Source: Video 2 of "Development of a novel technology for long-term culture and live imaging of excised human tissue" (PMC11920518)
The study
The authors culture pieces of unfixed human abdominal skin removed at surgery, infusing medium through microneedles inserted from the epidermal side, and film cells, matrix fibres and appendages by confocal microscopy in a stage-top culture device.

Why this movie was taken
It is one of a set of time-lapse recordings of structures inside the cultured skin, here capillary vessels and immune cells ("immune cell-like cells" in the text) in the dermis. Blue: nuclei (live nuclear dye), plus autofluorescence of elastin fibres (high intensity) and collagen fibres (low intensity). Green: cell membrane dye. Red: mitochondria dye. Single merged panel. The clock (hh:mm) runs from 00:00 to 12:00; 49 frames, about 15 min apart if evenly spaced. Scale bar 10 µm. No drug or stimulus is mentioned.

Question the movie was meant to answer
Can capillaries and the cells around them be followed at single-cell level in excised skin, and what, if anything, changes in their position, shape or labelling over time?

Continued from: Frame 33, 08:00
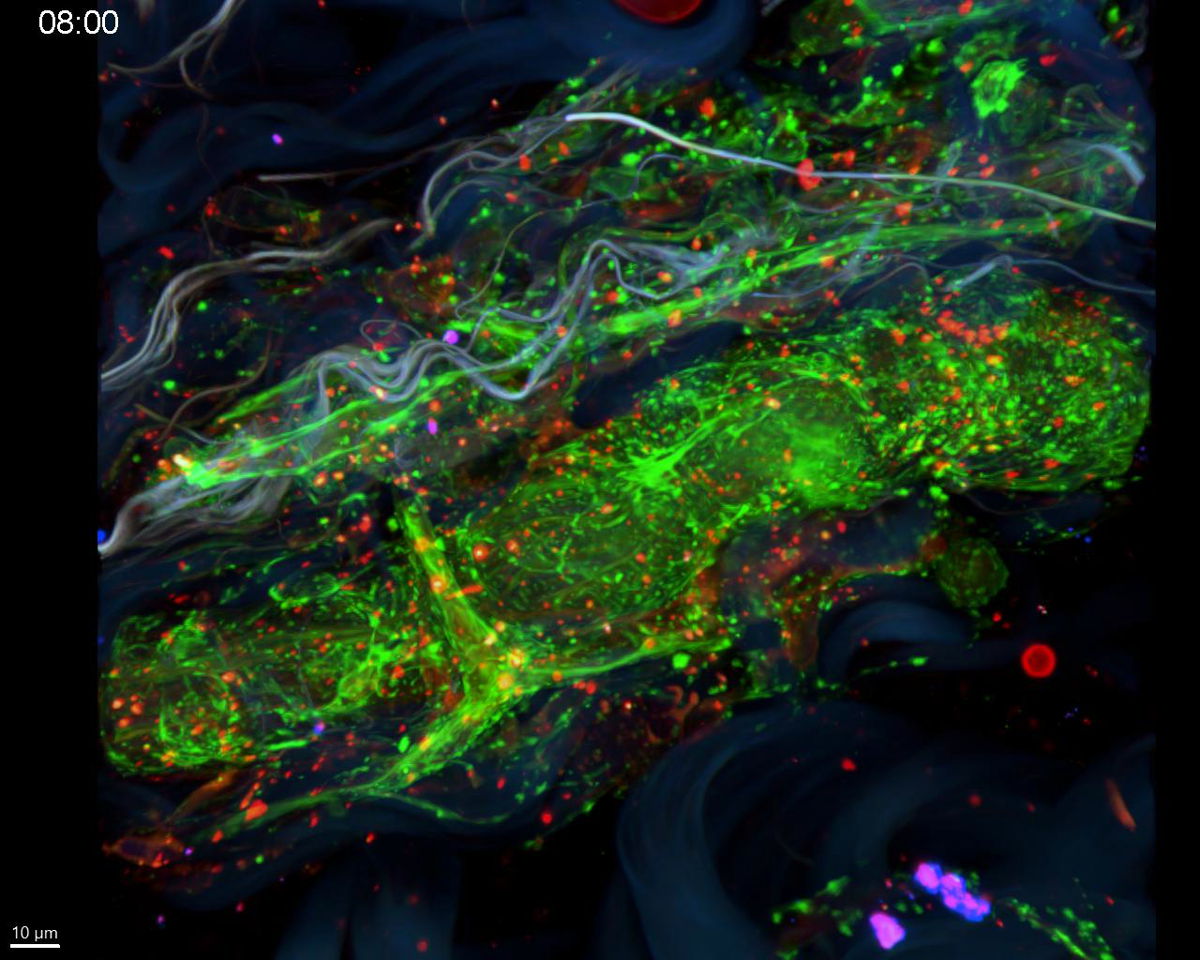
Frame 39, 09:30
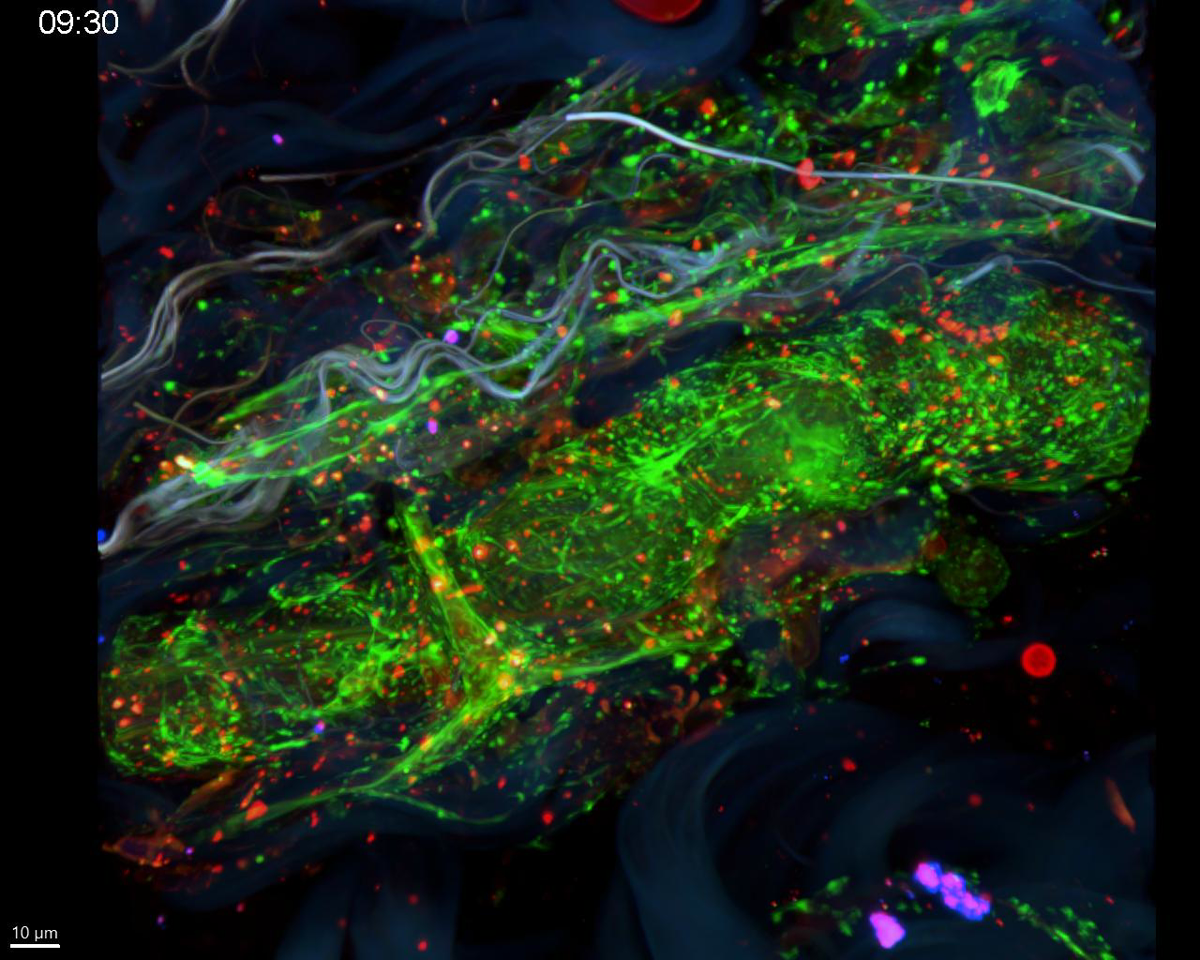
The dermal cells and vessels remain in a slow phase, with no further abrupt loss of membrane dye. The exception in form is the three-armed cell, whose arm leading away from both vessels goes on thinning, from about 4 to 3 µm, while its upper arm holds near 5 µm. A core remains along the whole arm, so its outer layer is losing membrane or dye rather than the arm withdrawing. Its bright mitochondrial puncta remain, and the larger tube keeps its outline.

The narrow vessel's strands are slightly fainter, probably from gradual dye loss or bleaching. The isolated rounded cell stays in place as a meshed shell. The elastin fibre crossing the narrow vessel is only partly visible from 08:30, loses most of its length at 09:15, then recovers by 09:30, matching a depth offset that deepens and resolves.

The loose specks still look like drifting debris. Clusters with mitochondrial signal appear in scattered places up to about 25 µm apart, with no connecting cell body or continuous path, and specks with nuclear-channel signal scatter separately at 09:15. Such particles could be fragments of dead cells, but their origin is not visible here.

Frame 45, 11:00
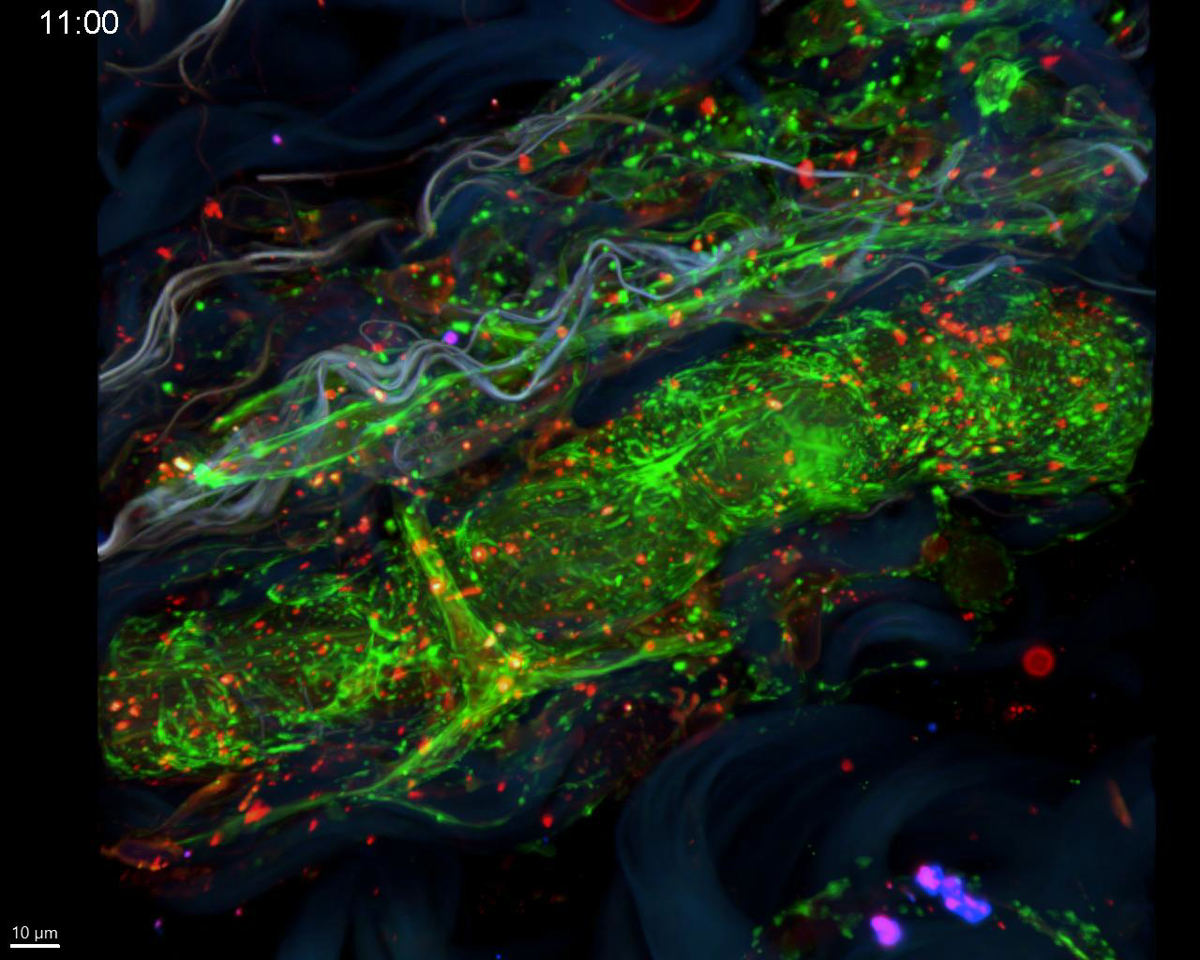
The settled cells and vessels still show no convincing new failure, and the largest apparent losses again come from a depth shift. Until 10:15 the tissue is almost unchanged, and the image stamped 10:30 only repeats that one. At 10:45 the elastin fibre crossing the narrow vessel has begun to drop out, and by 11:00 most of it is gone. The hazy mitochondria-bearing patch beside the larger tube thins in step, while other strands and mitochondrial puncta come into view at the narrow vessel's far end. This shift develops over two steps, so slow relaxation or swelling of the matrix is possible.

The isolated rounded cell loses much of its meshed surface at the same time, so its further decay cannot be judged here. The three-armed cell keeps its puncta and its upper arm, the thinned arm away from the vessels narrows little further, and the larger tube keeps its outline.

Mitochondrial-dye clusters and nuclear-channel specks keep changing place in the open matrix, while a smooth round body about 7 µm wide nearby, perhaps a lipid droplet or stray erythrocyte, stays fixed. That contrast supports loose debris in fluid rather than movement of the tissue itself.

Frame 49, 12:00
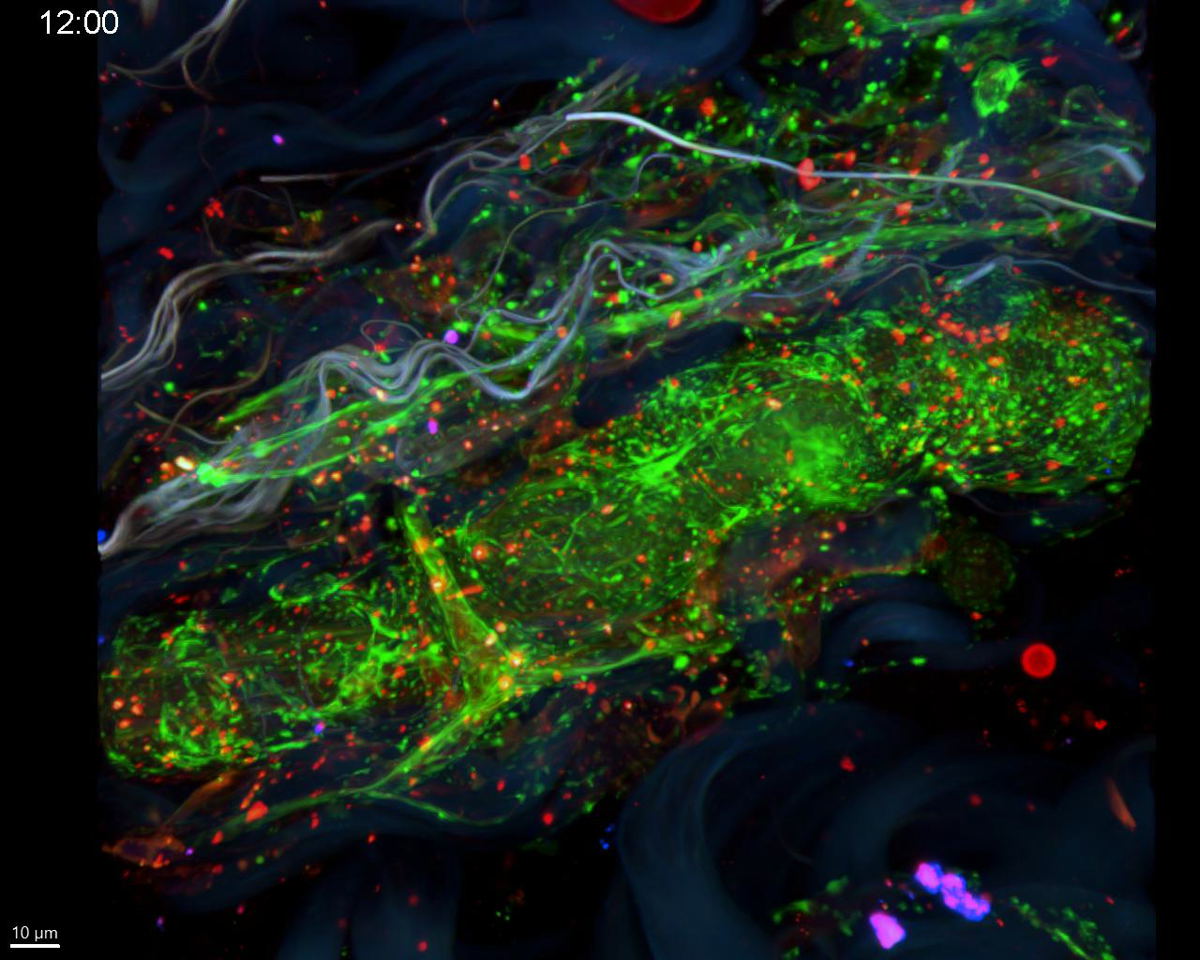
The cells and vessels end the 12 hours in a slow phase, with no new abrupt loss of membrane dye. The elastin fibre crossing the narrow vessel is back along its whole course by 11:30, though still faint at its far end, and brightens further to 12:00 as the hazy mitochondria-bearing patch beside the larger tube also returns. The 11:15 image repeats 11:00, so the return took up to 30 minutes. A reversible shift in depth, like the earlier ones, explains it best; slow elastic movement of the matrix may be what carries the tissue in and out of depth. The isolated rounded cell's finely speckled surface also reappears, so its apparent loss at 11:00 was not lasting breakdown.

The three-armed cell keeps its upper arm and mitochondrial puncta, while the arm away from the vessels ends as a core under 3 µm wide. The fixed nuclear-channel specks seen from 11:30 are largely ones already present before the shift, and the brightest loose ones are still moving.

Overall, the movie shows mitochondrial dye loss shared by many cells, then staggered membrane-dye loss from rounded cells and mural wrapping, probably through membrane failure, within lasting vascular architecture. It shows no convincing immune-cell migration, and persistence does not prove that the remaining cells are alive.

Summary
Dermal vessels and their neighbouring cells normally depend on blood flow; here infused medium replaces it. At 00:00 a narrow vessel with ring-like, probably mural, wrapping lies beside a larger tube, a three-armed cell (or capillary branch point) and several rounded cells, possibly mast cells or macrophages. Membrane dye strengthens until about 00:45, probably through continued uptake, while diffuse mitochondrial signal falls from the start and is about halved by 02:00. The rounded cells then lose membrane dye at different times: two from 01:00, the isolated one by 02:00, one between 02:00 and 02:45, and one after slow fading at 05:00–05:30. They leave outlines in place, one slightly swollen. Membrane failure is a likely cause, but dye efflux or degranulation remains possible. The narrow vessel's rings disappear stretch by stretch from about 01:15, leaving lengthwise strands. Later change is slow: the three-armed cell's arms thin one after another, and the larger tube keeps its outline to 12:00. Joint losses and returns of an elastin fibre and neighbouring material at 01:30, 04:30, 06:30, 09:15 and 11:00 reflect depth shifts, not matrix turnover.

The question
The movie answers this partly. Vessels and individual cells can be followed in place for 12 hours: the three-armed cell and larger tube are recognizable at 00:00, 06:30 and 12:00. Labelling changes most. The rounded cells just outside the narrow vessel and near the three-armed cell are bright at 00:00 and dim by 02:00, and the narrow vessel's rings are largely gone by 05:00. Positions barely change, and no cell convincingly migrates; loose particles move from the start, but probably as debris. Shape changes are slight swelling of the isolated cell and thinning of two arms. The movie does not establish cell identity, viability or perfusion, because it has no lineage or death marker and shows no flow, and nuclei are not visible in most cells. Depth shifts interrupt tracking, and ten of the 49 images repeat the one before, so some changes are timed only to 30 minutes.

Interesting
1. In all five bright rounded cells, mitochondrial signal halves before membrane dye does, by minutes in the first cells and by about four hours in the last. Mitochondrial signal falls nearly together, membrane dye one cell at a time. Depolarization may precede membrane failure, or the mitochondrial dye may simply bleach or wash out everywhere. Sure of the order; unsure of death. Test with an impermeant death dye, a potential-independent mitochondrial marker, mast-cell and macrophage markers, and different light doses.

2. The narrow vessel loses its ring-like membrane pattern but keeps lengthwise strands (00:00 versus 05:00). In the paper's Video 1, the circumferential wrapping of a larger vessel dims but is still visible after 12 hours, so the loss is not inevitable in this culture. Mural cells here may fail before endothelium, or simply retain dye less well. Fairly sure of the pattern; unsure of its cause. Test with live mural and endothelial markers, then stain for basement membrane.

3. The larger tube's membrane dye gathers into a star-shaped focus that brightens within the first hour, with short, curled strands clear by about 02:00; the focus persists to 12:00. This could be internalized membrane, retracting cell processes, dye aggregation in dying cells or, at first, ordinary dye uptake by an existing structure. Moderately sure of rearrangement; low confidence in mechanism. Test with endosome and actin markers, endocytosis inhibitors and fixed-tissue controls, and establish whether the tube is a blood or lymphatic vessel.

